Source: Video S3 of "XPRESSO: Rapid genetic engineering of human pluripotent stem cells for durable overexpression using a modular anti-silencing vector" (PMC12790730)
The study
The authors insert transgenes into human induced pluripotent stem cells (hiPSCs) with different transposon vectors, differentiate the cells, and test expression and function of the transgenes.

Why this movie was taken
It shows cardiomyocytes differentiated from the XPRESSO-CoChR line. CoChR is a light-gated channel fused to EGFP; XPRESSO is a vector with a UCOE element, CAG promoter and WPRE element. The file seems to join several clips: it opens with a transmitted-light view of a cell cluster and ends with a false-colour map, probably optical mapping of electrical activity in a confluent cardiac cell sheet. The text cites this video for spontaneously beating cells under prolonged illumination, sheets given focal illumination at different sites, and sheets with induced rotor-like arrhythmias given diffuse illumination (XPRESSO-CoChR compared with EF1α-CoChR). Clip order, colour scale, scale bar and frame timing are not given; many frames are repeats.

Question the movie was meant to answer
Does illumination change the beating or electrical activity of these cells and sheets, and if so how?

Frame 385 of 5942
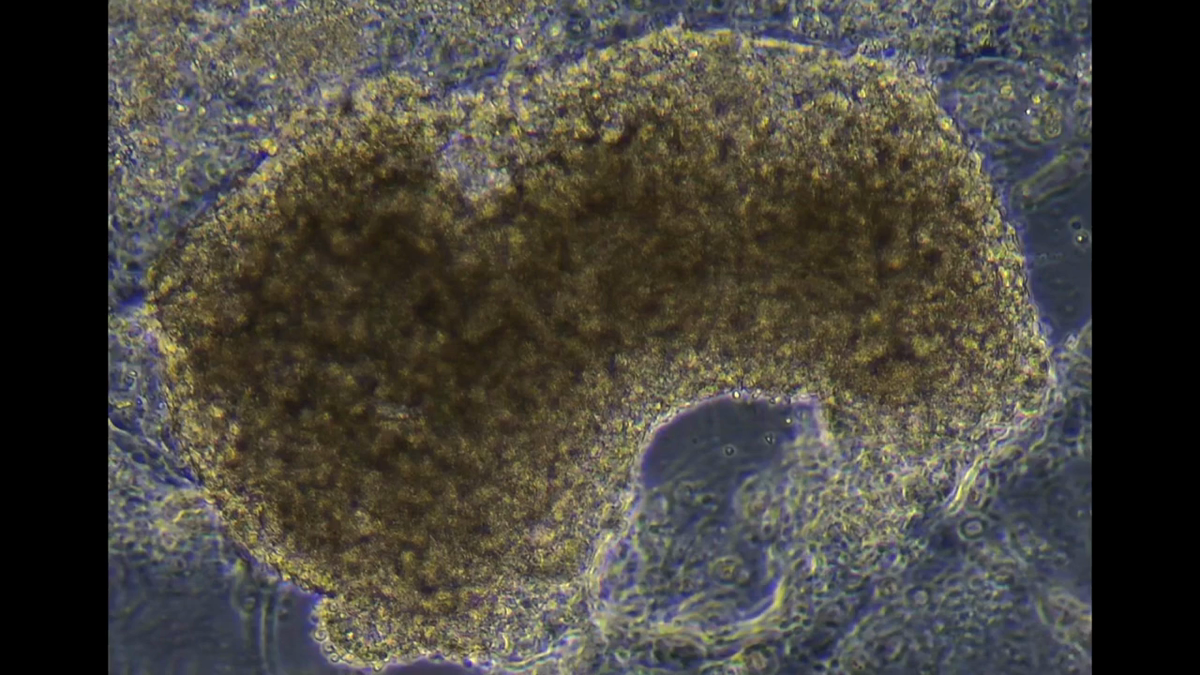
The main mass is probably a cluster of hiPSC-derived cardiomyocytes, piled so many layers deep that its core blocks most of the transmitted light, while its rim is thin enough to show granular, packed cells. Flatter cells, perhaps including non-myocytes, spread around it, leaving cell-poor gaps, and the cluster's edge stays joined to this layer in places, so any contraction would tug on its neighbours. Title cards say the cells were differentiated 185 days after transfection and announce "Optogenetic Pacing", so the first question is whether light can trigger beats in cells that have carried the transgene for half a year.

In such cells generally, pacemaker-like currents drive spontaneous depolarization, gap junctions pass each action potential on, and calcium entry triggers further calcium release that makes the sarcomeres shorten, so a coupled cluster beats as a unit. CoChR adds a light-operated switch: blue light opens this cation channel and inward current depolarizes the membrane. A brief depolarization can trigger a beat, whereas a sustained one can hold sodium channels inactivated and block excitation; in engineered human heart tissue a cation channelrhodopsin did both (PMC10730631).

At this moment the cluster is intact and attached. The view is held still, so it cannot show beating, and neither EGFP nor a stimulating light is evident yet.

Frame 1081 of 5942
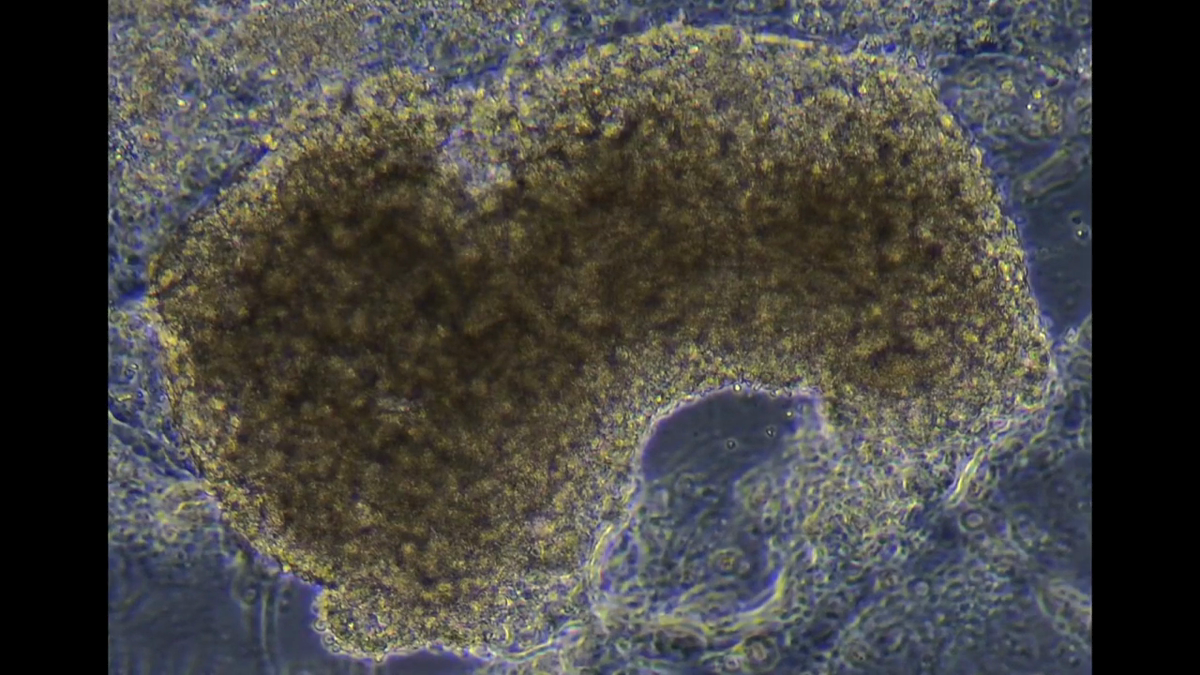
CoChR now paces the cluster: six brief flashes are each followed by a contraction. Before them the cardiomyocytes beat on their own twice, about 100 frames apart, each time drawing the arm's outer rim inward while the flat cells nearby stayed put. The flashes come faster, every 60 to 80 frames, and the tissue follows one to one. In the first lit view of two flashes the cluster is still extended; by the next sampled view its rim has drawn in, and it is still contracted when transmitted light returns, relaxing soon after. Contraction locked to the light at a rate above the spontaneous one is what triggered beats should look like, whereas chance overlap with the natural rhythm would drift out of step.

Each flash probably opens CoChR long enough to bring the cells to threshold, after which sodium and calcium channels, gap junctions and calcium release carry the beat as usual, so even weakly expressing cells would be driven by their neighbours. EGFP fluorescence fills both lobes and the arm and is absent from the cell-poor gap, confirming that the cluster carries the channel; the half-dark views are changeovers between light sources, not cells lacking it.

After the last flash the cluster relaxes and stays extended, without contracture or detachment. Contraction reports the response, not the membrane voltage itself.

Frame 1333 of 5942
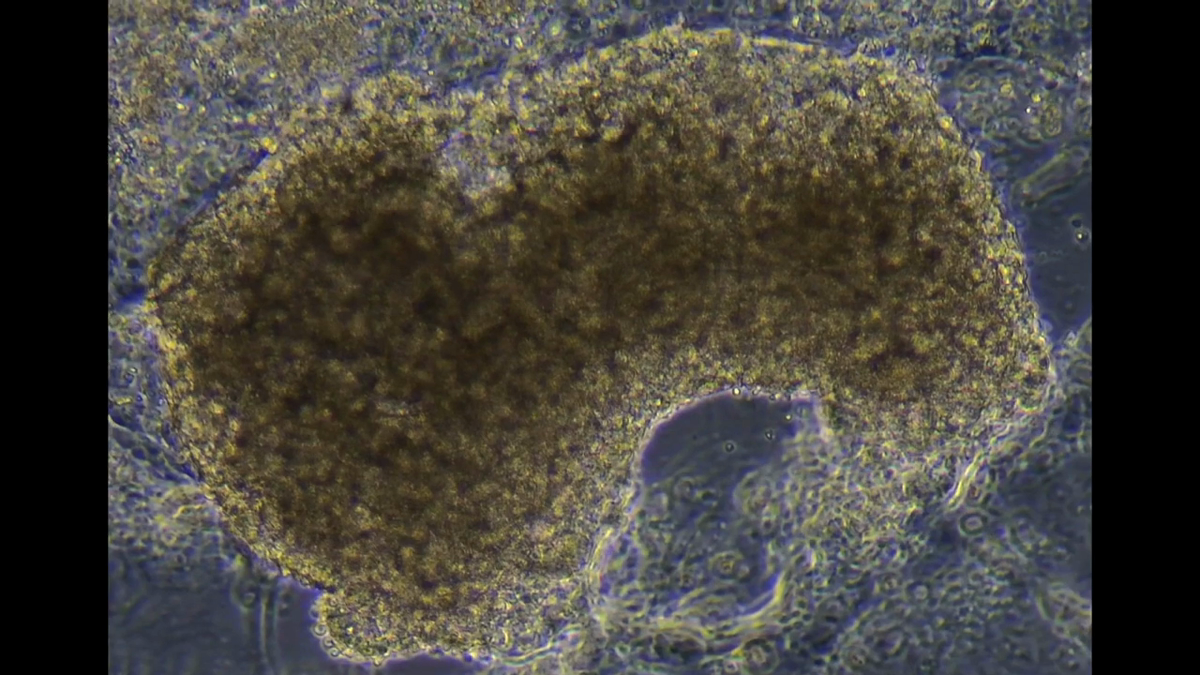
The cardiomyocytes beat on their own again once the flashes stop. Twice in this stretch, about 110 frames apart, the thick curved arm shortens: its outer rim draws inward, its texture blurs and the notch tightens, then all of it springs back and rests until the next beat. The flat cells and the gap's far edge hardly move, so this is active shortening and not drift. Its size and posture match the light-triggered contractions, which suggests that flash-driven and spontaneous beats use the same excitation and calcium release.

The first spontaneous beat comes roughly one natural cycle after the last flash. Faster driving therefore did not suppress the pacemaker for long; the triggered beats probably just reset it, so that it needed one ordinary cycle to fire again.

The reversibility fits calcium rising to engage the sarcomeres and then being pumped back into stores, with the anchored edge limiting the shortening. No excitation light is visible here. The last views are a held still in which the whole field is shifted together, so they add no further beat.

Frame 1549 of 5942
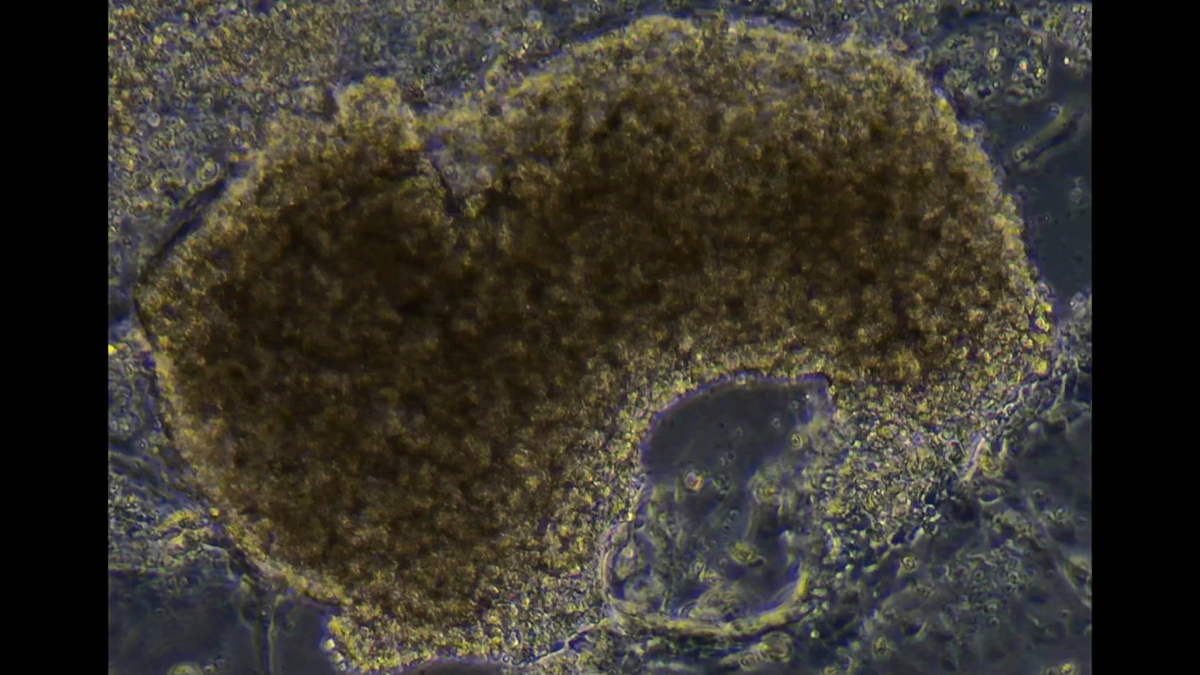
The same cardiomyocyte cluster now enters what the movie's title card calls "Optogenetic Silencing", so the test turns from triggering beats with brief flashes to asking whether holding CoChR open stops them.

The cluster is recognizable by its notch, curved arm and the gap beneath it, but this is a separate recording in a slightly different focal plane, perhaps with some remodelling between recordings. The cleft at the notch is narrow and sharp, as it was during the beats of the pacing clip, so the tissue may have been caught in contraction; a single held view cannot settle this, nor tie it to light.

The same channel can give opposite outcomes because of time. CoChR passes cations with a reversal potential near zero, so a short opening reaches threshold and lets the cell repolarize, whereas sustained current would probably hold the membrane depolarized, keep sodium channels inactivated and prevent pacemaker cells from repolarizing for the next beat. Gap junctions would spread that hold. No stimulating light is evident yet, so silencing is not shown; a pause locked to illumination, then recovery, would support it.

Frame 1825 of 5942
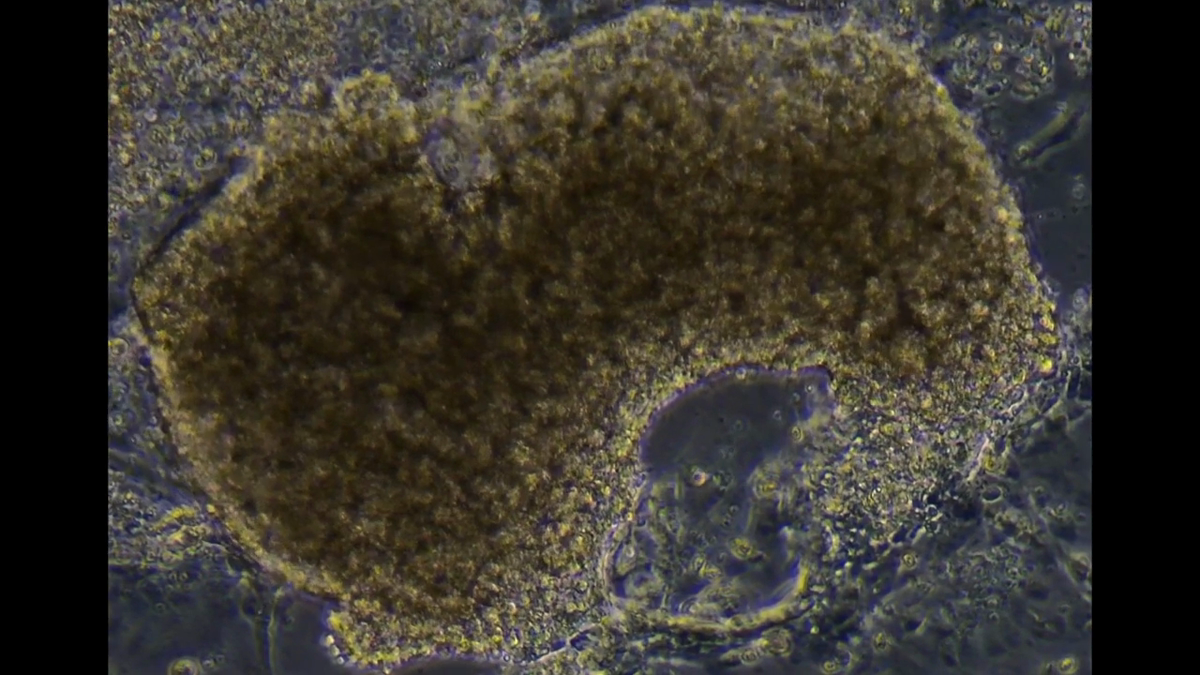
The cardiomyocyte cluster is beating regularly: it switches between a drawn-in state and a more extended one, with three contractions in this stretch at intervals of about 100 frames. In the drawn-in state the arm's outer rim sits closer to the core, its texture blurs and the cells at the notch close to a narrow cleft. In the extended state the rim moves out, cell texture sharpens and the notch opens into a paler patch. The flat cells nearby barely move, so this is not drift.

The drawn-in state lasts only about a third of each cycle and the extended one is the resting posture, so the drawn-in state is the contraction. The arm and notch change together, as expected if gap junctions spread each action potential and calcium release shortens the cells nearly in unison. The interval matches the spontaneous rhythm of the pacing clip, so one pacemaker site probably still sets the pace.

No stimulating light is evident, so this is the spontaneous baseline before silencing. The last beat has just relaxed, which means the next one would be expected roughly a cycle later.

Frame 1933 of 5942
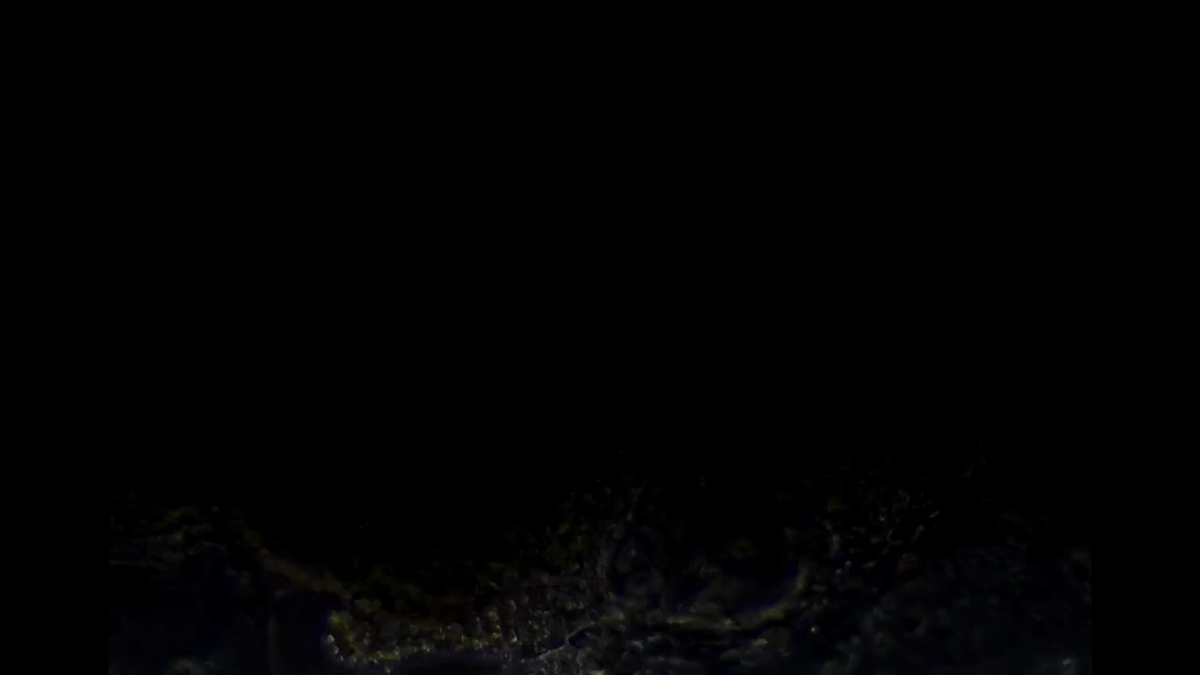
The cardiomyocytes stop beating while CoChR is illuminated, but they stop in contraction. With EGFP excited, the arm's rim is drawn in and the notch is closed to a narrow cleft, matching the contracted posture of the earlier beats and not the extended one, and this hold lasts through the whole exposure of about 80 to 90 frames. An ordinary beat relaxed within about 40 frames, so this is a sustained contraction. In the first lit view the rim is still slightly further out, so light seems to trigger a contraction that then fails to relax.

Excitation light probably keeps CoChR open, so inward current holds the cells depolarized, with sodium channels inactivated and the pacemaker cycle arrested. That is electrical silence without mechanical rest: at a plateau-like voltage some L-type channels may stay available, sodium loading may slow calcium export, and channelrhodopsins generally pass some calcium themselves (PMC11592924), so cytosolic calcium could stay high enough to keep the sarcomeres engaged. Posture does not report voltage, so this cause is a guess.

EGFP extends through both lobes and the arm; its patchiness partly reflects tissue thickness, and its steadiness reports channel abundance, not opening. The near-black view is the changeover as excitation ends. Prompt relaxation afterwards would argue for channel-driven hold over light damage.

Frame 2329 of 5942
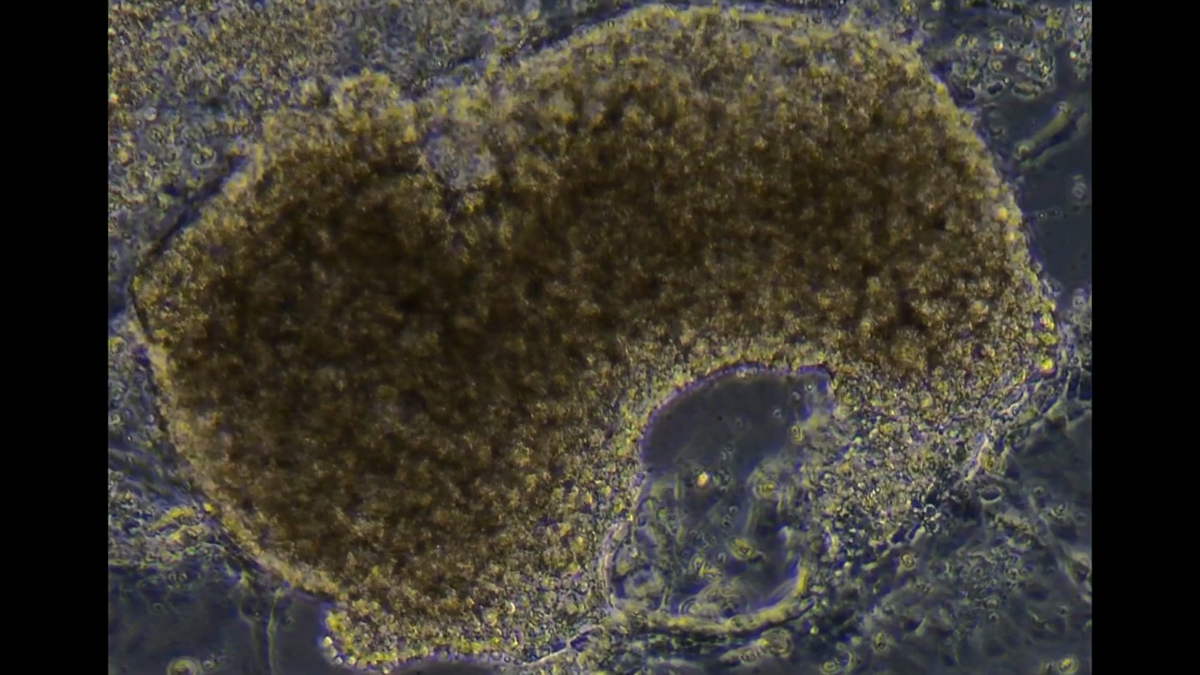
The cardiomyocytes relax almost as soon as excitation ends, then wait, then beat again, so the arrest under light is reversible. By the first clear view the arm's rim has moved out and the notch has reopened, leaving only a trace of the contraction that was held throughout the exposure. Closing CoChR therefore releases the sarcomeres quickly, as expected if repolarization stops calcium entry and pumps clear the rest; injury contracture would not let go like this.

The cluster then stays extended for about 120 frames from light-off before its rim draws in and the notch closes. Two more contractions follow at about 110 to 120 frames, each relaxing fully, while the flat cells beside them barely shift. The wait before the first beat is about one spontaneous cycle, so the pacemaker probably simply restarts its normal slow depolarization from the moment it repolarizes, with no clear extra suppression.

Three tissue-wide contractions mean that excitation, coupling, calcium release and sarcomeres all still work, which argues against lasting light damage. Cells lacking CoChR would be needed within the same test to rule out an effect of light alone.

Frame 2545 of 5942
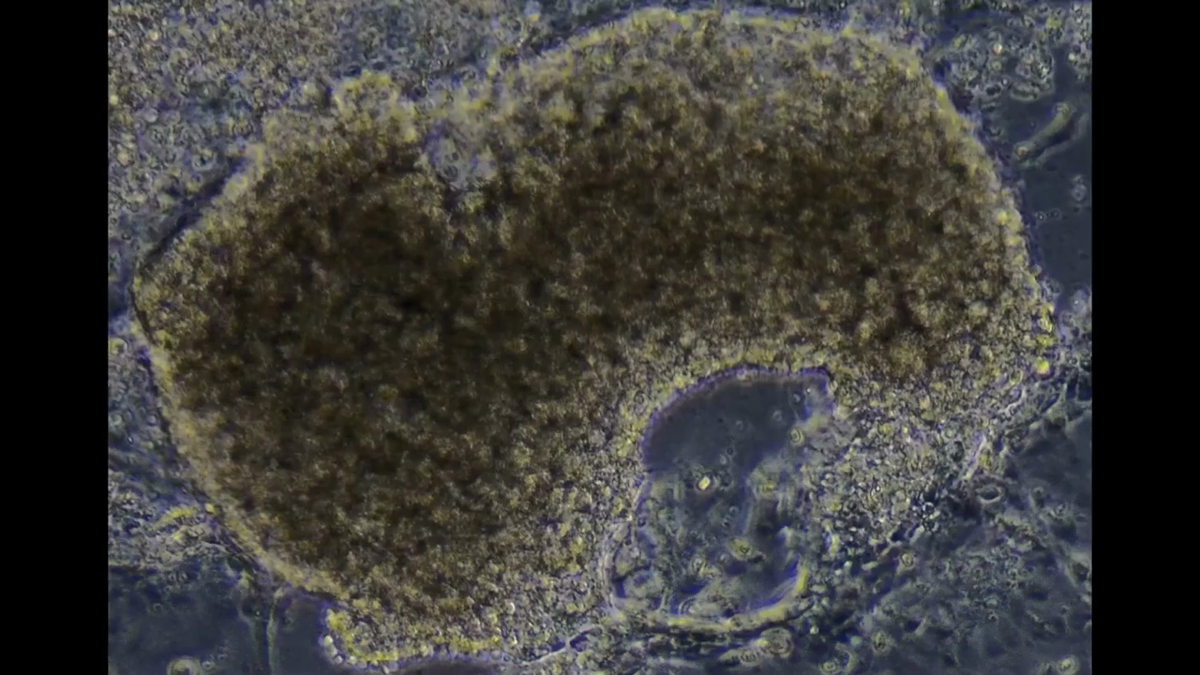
The cardiomyocytes enter a second, longer spell of illumination and again lock in contraction, so the response repeats in the same tissue. The cluster is extended just before the light; by the first clear lit view its rim is drawn in and its notch closed, and it keeps that posture for about 180 frames, well over the interval between spontaneous beats. Only a very slow outward creep shows, a small fraction of a beat's movement. No beat interrupts it.

Because light arrived while the tissue was at rest, the contraction was probably started by CoChR, as in the pacing flashes, and then prolonged because the current never let the membrane repolarize. Sodium channels would stay inactivated, so no new action potential could form, while enough calcium remained in the cytosol to hold force. The slow creep might reflect gradual L-type inactivation or partial CoChR desensitization, though bleaching or blur could also shift the apparent edge.

EGFP barely dims, so little of the fluorophore bleaches. Excitation has now ended, and the first transmitted view is already close to the extended state, with a trace of shortening left: the hold is released with the light. No new beat has appeared yet.

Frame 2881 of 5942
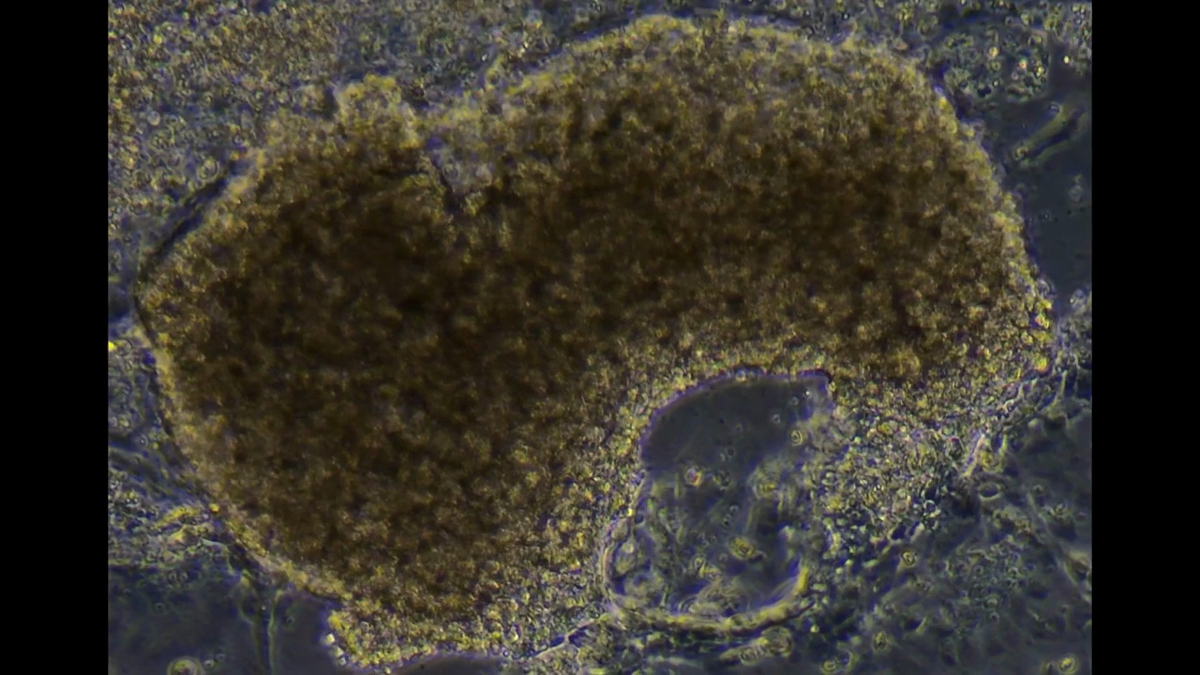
The cardiomyocytes recover from the second exposure too, but more slowly. The cluster finishes relaxing and then stays extended for about 200 frames after light-off, close to two of its earlier cycles, before the arm's rim draws in and the notch closes. It relaxes, and a second contraction follows about 140 frames after the first. The flat cells alongside barely shift, so excitation, coupling, calcium release and sarcomere shortening still work across the arm.

The quiet stretch is longer than the roughly 120 frames after the shorter exposure. Channel closure and sodium-channel recovery are usually fast, so the extra wait may reflect sodium loaded through CoChR: the sodium–potassium pump would export it, carrying net outward current that slows pacemaker depolarization. The somewhat long next interval fits a pacemaker still slowed. With only two exposures in one cluster, ordinary variation in rhythm could give the same pattern.

The final view is not the next moment of that last beat: loose particles in the gap and the overall exposure jump, and the tissue is then frozen in its contracted posture. It is probably a held still added by editing, so it says nothing about how that contraction ended.

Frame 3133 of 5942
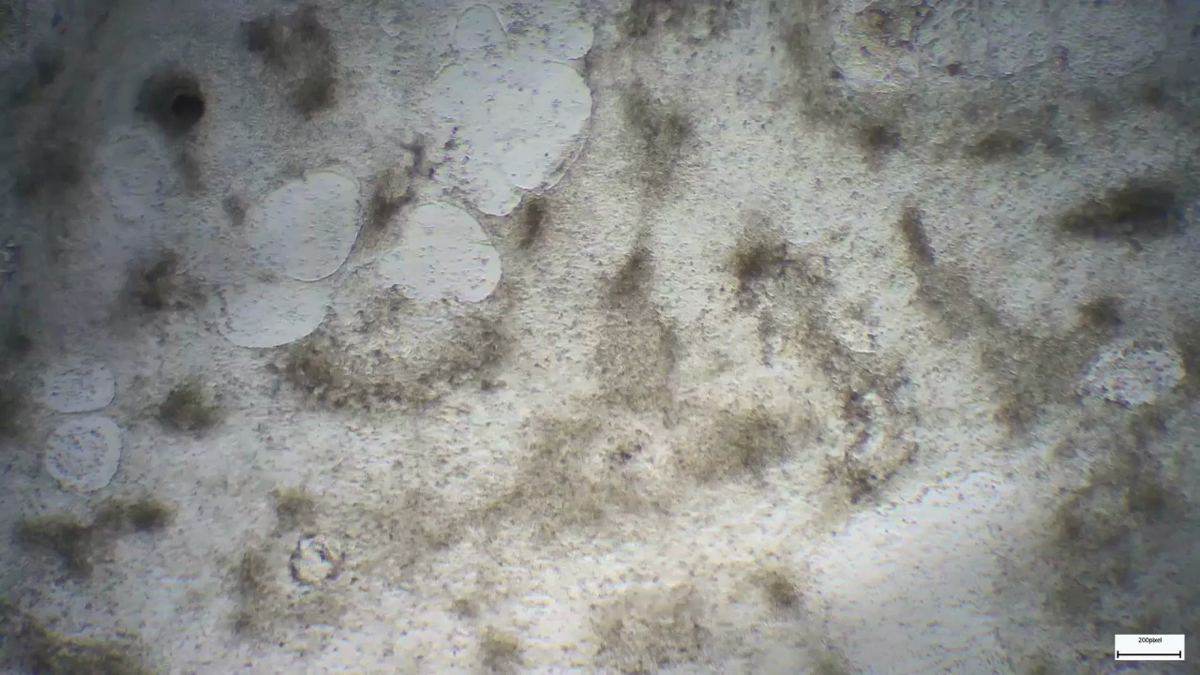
The experiment moves from one cluster to a whole cardiomyocyte culture, still in the plate where it differentiated. The title card announces reversible silencing there, but that is the authors' claim, not yet something these cells have shown. The first cluster leaves as a held still in its contracted posture, which adds no further beat.

This culture is a broad, uneven sheet: thick, light-blocking ridges and mounds, probably rich in layered myocytes, are joined by thinner tissue. Smooth-edged rounded windows interrupt it, probably where contractile tension has pulled the sheet open, though thin-walled fluid-filled blisters could look similar.

Gap junctions could carry action potentials around these windows, so distant ridges may beat together. Silencing such a network is harder than silencing one cluster: any unlit or weakly expressing pacemaker region could keep driving its neighbours. A single view shows neither beating nor stimulation, and motion would report contraction, only indirectly electrical activity.

